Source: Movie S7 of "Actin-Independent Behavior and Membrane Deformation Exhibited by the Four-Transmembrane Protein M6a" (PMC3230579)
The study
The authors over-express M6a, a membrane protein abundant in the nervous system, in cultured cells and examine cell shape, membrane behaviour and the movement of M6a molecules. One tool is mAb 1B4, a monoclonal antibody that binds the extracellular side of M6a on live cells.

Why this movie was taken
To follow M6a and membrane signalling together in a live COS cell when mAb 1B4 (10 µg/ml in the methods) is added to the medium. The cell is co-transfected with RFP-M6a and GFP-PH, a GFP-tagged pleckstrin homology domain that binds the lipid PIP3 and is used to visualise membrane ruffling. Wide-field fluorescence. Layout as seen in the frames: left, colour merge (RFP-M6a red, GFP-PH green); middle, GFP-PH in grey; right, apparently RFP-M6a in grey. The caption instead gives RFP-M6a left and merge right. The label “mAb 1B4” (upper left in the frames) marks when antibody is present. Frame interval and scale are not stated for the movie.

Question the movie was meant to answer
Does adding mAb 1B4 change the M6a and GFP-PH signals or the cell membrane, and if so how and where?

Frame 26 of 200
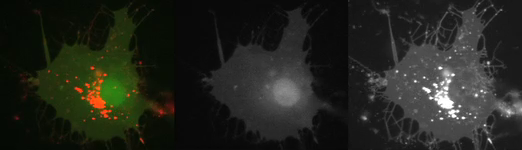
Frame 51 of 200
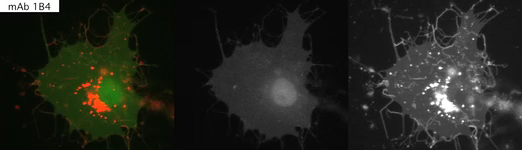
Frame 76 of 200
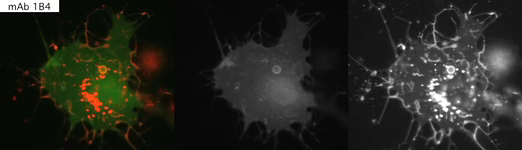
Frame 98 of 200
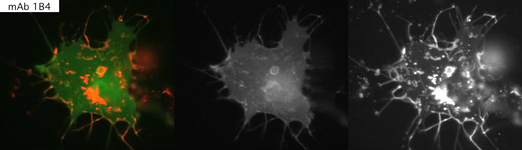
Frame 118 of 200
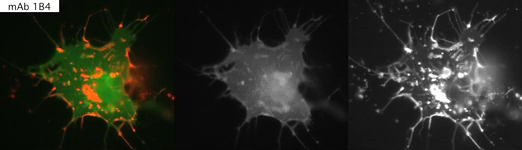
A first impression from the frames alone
M6a collapses from a diffuse coat into lines and thick fibres within a few frames of the antibody label, along the cell body and the edge together. Seen: the diffuse coat is steady until the label at 46; by 51-57 fibres brighten and kink, and short M6a lines appear over the cell body. By 76-98 these are worm-like tracks and M6a between them is dimmer. GFP-PH marks some tracks later. Known: bivalent antibody can cross-link a membrane protein. Inference: the lines are probably membrane folds or tubules rather than flat patches, because the cytosolic probe follows some of them; M6a clustering may bend the membrane or move into existing curvature. A focal shift at fluid addition could exaggerate the first frames but explains the progressive thickening poorly.

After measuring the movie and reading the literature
Antibody gathers M6a into lines and fibres
In one filmed cell, an antibody that grips the membrane protein M6a is followed within a few frames by bright lines on the cell body and brighter fibres at the edge, while M6a between the lines slowly dims; the source paper already describes this aggregation.

M6a is a membrane protein that, when over-expressed, covers COS cells and forms thin, trembling membrane tubes. The movie asks what happens when an antibody grips it from outside. The first reader saw a diffuse coat turn into lines and thick fibres soon after the antibody label.

What could not be tested comes first. No buffer, isotype or Fab addition was found for this experiment, and no electron microscopy after antibody, so cause and membrane shape stay inferred. This is one cell and one addition.

The observation is partly confirmed. After the label at frame 46, line-like M6a pixels on the cell body rise from about 1.8% to 3.7% at frame 48 and 7.5% at 57. M6a between lines falls about 20% by frame 60 and 40% by frame 98, while GFP in the same pixels does not fall. The edge zone brightens locally. Against the wording: the coat drains slowly rather than collapsing; the one edge fibre tracked neither thickened nor brightened; summed peripheral M6a fell; and faint mobile squiggles were on the body beforehand.

Focus or cell height changed in these frames: the nucleus faded and a ring vesicle sharpened. This may exaggerate the start, and blur can account for part of the coat drop. It does not make the lines: erasing them takes a blur that would nearly double the cell-edge width, which stayed constant in both colours.

The interpretation is partly supported. Gathering of M6a by the antibody fits. Isolated tubules freeze and brighten in the one other fluorescence movie with this antibody, and two movies with other drugs show no visible consolidation, though these are not antibody controls. The argument that the lines must be folds because the GFP probe follows them fails: GFP is equally raised on pre-antibody ridges and on M6a puncta. Existing tubules that froze and consolidated may explain many lines. Recruitment from the coat is less sure: one clean line of two grew brighter at near-constant length, but its fixed-aperture measure fell after frame 58.

The source paper reports the result: the antibody 'instantaneously consolidated the membrane tubules over the cell bodies', and RFP-M6a 'is aggregated'. Fig 4 shows the lines at 2 min, apparently in another cell. Later work follows M6a internalisation with an anti-M6a antibody over 30-60 min. All that is left as new is the measured slow dimming between lines in one cell. A membrane dye or electron microscopy, with Fab and isotype controls, would decide whether new curved membrane is made.

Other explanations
1. Focal shift at addition alone (about 7%). For: nucleus fades, ring vesicle sharpens, and blur can mimic some of the coat drop. Against: edge width unchanged in both colours, coat loss continues to frame 98, GFP in the coat does not fall; puncta do not sharpen (25th percentile width 1.95 to 2.26 px). It may exaggerate the first frames. 2. De novo folds or tubules from the coat (about 20%; can coexist with the best account). For: coat loss and one line's growth. Against: earlier squiggles; no EM or membrane dye after antibody. 3. Flat linear M6a patches (about 15%). GFP-PH does not exclude them: GFP on lines exceeds a shifted-mask null (frame 57: 5.5 vs 1.2 +/- 0.8; frame 76: 6.0 vs 0.2 +/- 1.4), but pre-label ridges already show 3-6 and M6a puncta 7-14, and the excess on lines does not rise in frames 47-63 (3.5-5.1), so bleed-through or thickness suffices. 4. Bleaching (about 2%): flat for 45 frames. 5. Any fluid addition (about 6%): not tested on a whole cell; S3 and S5 tubules do not consolidate visibly.

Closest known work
Nearest: PMC3230579 (source, opened): same antibody, movie, aggregation and speed; left over is only the measured slow loss of M6a between lines, in one cell. PMC5611492 (opened by passages): anti-M6a mAb on HEK cells and neurons gives internalisation over 30 min-1 h, with an isotype control; no fast surface lines in the passages read. Not opened, abstract openings only: PMC5613303, extracellular mAbs to aquaporin-4 enhance endocytosis, different protein; PMC8786313, SNX9 makes tubules out of CD28 clusters, through a BAR protein.

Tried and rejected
GFP-PH on lines as proof of folding: rejected. Pre-label fluctuation as predictor: r = -0.02. Total M6a balance: fails from saturation (0.6-1.6% of pixels) and a mask shrinking with the cell. Thresholded line mass undercounts dim early lines; fixed aperture fails late. Second line contaminated by bright puncta before frame 50. Puncta width: median rose 2.26 to about 3-3.7 as lines join puncta; lower percentiles rose slightly, so no sharpening. First edge-width attempt gave no values, redone. S3 and S5 motion first read 1.0 because of duplicates or overlays; without duplicates S3 is 0.91 to 0.88 and S5 1.0 to 0.99. S5 peak signal went up in one crop (80 to 92) and down in another (79 to 69), so it is not used.

